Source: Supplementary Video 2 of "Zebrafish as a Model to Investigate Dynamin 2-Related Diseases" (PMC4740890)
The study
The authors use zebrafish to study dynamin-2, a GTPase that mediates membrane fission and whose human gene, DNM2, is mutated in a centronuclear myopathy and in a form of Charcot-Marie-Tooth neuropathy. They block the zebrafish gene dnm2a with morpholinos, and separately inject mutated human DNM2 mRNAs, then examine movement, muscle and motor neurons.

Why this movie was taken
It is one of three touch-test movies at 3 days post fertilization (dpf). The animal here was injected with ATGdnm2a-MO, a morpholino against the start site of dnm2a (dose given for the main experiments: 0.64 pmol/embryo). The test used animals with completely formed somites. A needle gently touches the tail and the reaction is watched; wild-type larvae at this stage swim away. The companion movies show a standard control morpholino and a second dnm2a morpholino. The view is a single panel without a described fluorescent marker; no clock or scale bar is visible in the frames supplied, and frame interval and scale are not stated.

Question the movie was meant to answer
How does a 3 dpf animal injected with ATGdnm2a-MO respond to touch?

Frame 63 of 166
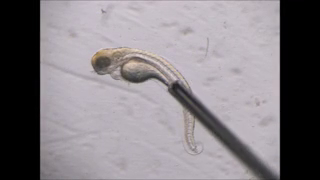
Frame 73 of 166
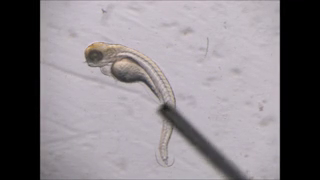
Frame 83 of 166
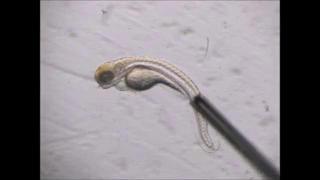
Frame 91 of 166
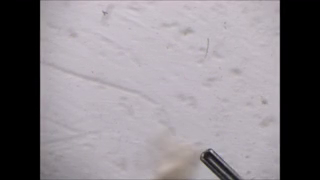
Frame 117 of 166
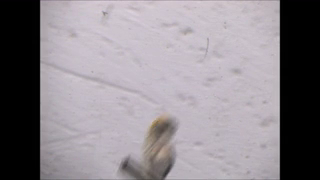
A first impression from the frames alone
The only large burst follows tail-end pressure, after several trunk contacts that only pushed the body. Frames: probable trunk contacts (about 48, 57, 69, 82-83) shift or pivot the larva with little shape change. After the needle lies on the tail end, the larva is gone within the sampled interval and only a smear remains. Inference: output looks all-or-none rather than uniformly weak, which points to a raised threshold or unreliable triggering more than a total loss of force. Site of touch, stronger pressure and summation or sensitisation from repeated handling are confounded here. The later strong trunk contact (139-140) also gave no recognisable swim, which slightly favours touch site over simple build-up, although fatigue or refractoriness after the burst is also possible.

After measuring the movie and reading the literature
Weak-mover fish darts once after many pushes
In one film of one young zebrafish with reduced dynamin-2, the animal was shifted by a needle at least four times without darting off and then left the view under its own power when the needle reached its tail end, but the film cannot show whether place, strength or repetition of touch made the difference.

What cannot be tested comes first. This is one larva, one clear tail-end placement and one clear departure, with unknown force and timing. Threshold, touch site and build-up from handling cannot be told apart.

A normal 3-day-old zebrafish darts away when its tail is touched. This larva, given a morpholino against dnm2a, was filmed as an example of a defective response. It was shifted by the needle in at least four episodes without recognisably darting, then left suddenly once the tip lay on its tail end.

The departure is real and almost certainly the animal's own. It moved at least 86 px between two distinct images while the needle tip moved 12-18 px and the background stayed fixed. It left the view and re-entered far from the needle. In images where the whole body shows, head-to-tail distance stayed at 123-127 px, so it was not left bent by those pushes. Needle occlusion prevents that test in two of the four episodes, and brief weak flexions could fall between images. Still, this animal could produce a forceful escape, which the wording 'almost total absence' or 'weakly flexed' does not convey.

Several results count against the first reader. Only 49 of 166 frames are distinct, and some are held for up to 15 frames, so another burst could be hidden. The needle had already overlapped the hind body and tail, in focus, at 78-79 without a response. In both other 3-day movies, departure followed trunk contact.

One result counts against my own reading. The control larva also lies still under an overlapping needle, but that needle starts out of focus and never displaces it, so it may not have been touched until just before it left. The control therefore does not prove that normal larvae ignore contact, nor does it prove a threshold difference. All five companion movies show waiting and then a change of place, but long held images span that change in two of them, and the CMT-mutant animal barely travels.

The best reading is an ordinary escape in a partly impaired animal that fails on some contacts and succeeds on one. The source reports mixed response rates, not this sequence. The closest earlier study allowed three tail touches and found 87.2% of dnm2 morphants unresponsive, leaving a responding minority. What is added here is a single within-animal example. The larva's bent body, unlike the straight C1 class, is a further caution.

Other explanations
These overlap and cannot be cleanly separated. 1. Tail-end touch is the effective site (about 12%). For: burst follows the tip landing on the tail end. Against: one event; hind-body/tail overlap at 73-79 without response; Videos 1 and 3 depart from trunk contact. 2. Summation or sensitisation from handling (about 12%). For: it came last of five displacing or tail-end episodes; in Video 3 departures also follow prolonged contact. Against: no later recognisable burst despite more handling, though holds could hide one; repeated head stimulation at 1 Hz in normal 3-4 dpf larvae gives habituation (PMC6449028), a different stimulus. 3. Needle flick or dish motion (about 3%). Against: needle 12-18 px versus >=86 px, fixed background, re-entry far from needle. 4. Coincident spontaneous swim (about 3%): one event cannot exclude it. 5. Other, including abnormal body shape limiting earlier movement (about 5%).

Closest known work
Nearest: PMC3572173 (opened at the touch passages): dnm2 morphants at 3 dpf, tail touched with forceps, scored 'no response' after three consecutive failed stimuli; 87.2% of dnm2 morphants (n=203) versus 4.0% of controls (n=204) failed. Same: reduced touch response, repeated tail stimuli, a responding minority. Left as new: only a within-animal sequence of four displacements and one departure, n=1, no site comparison. PMC4904276 (opened): in 1.5-day larvae anterior Rohon-Beard stimulation gives larger turns and multi-cell input gives the contralateral turn; normal circuit, optical stimulation. PMC6449028 (opened): touch escape scored against a threshold, habituates; head stimulation in normal larvae. PMC3882057 (opened, no match for touch/escape/swim/fatigue; abstract): DNM2-S619L gives defective excitation-contraction coupling in zebrafish; different manipulation.

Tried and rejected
Needle flick and dish motion: disfavoured by needle tracking and background registration. Registration outliers at 52, 54, 139 and 143-160 set aside: needle or larva in or near the test patch. Chord at occluded images rejected, so shape is tested in only part of the earlier series. Speed and latency: not computable, frame interval unknown and images held unevenly. Tail-site requirement: contradicted by Videos 1 and 3. Needle-edge sharpness as a depth proxy: does not separate effective from ineffective overlaps (46.8 at 88 with burst next; 57.7 at 79 with none). Not run: frame-by-frame contact scoring of Video 5, and any force or latency measure (not possible).

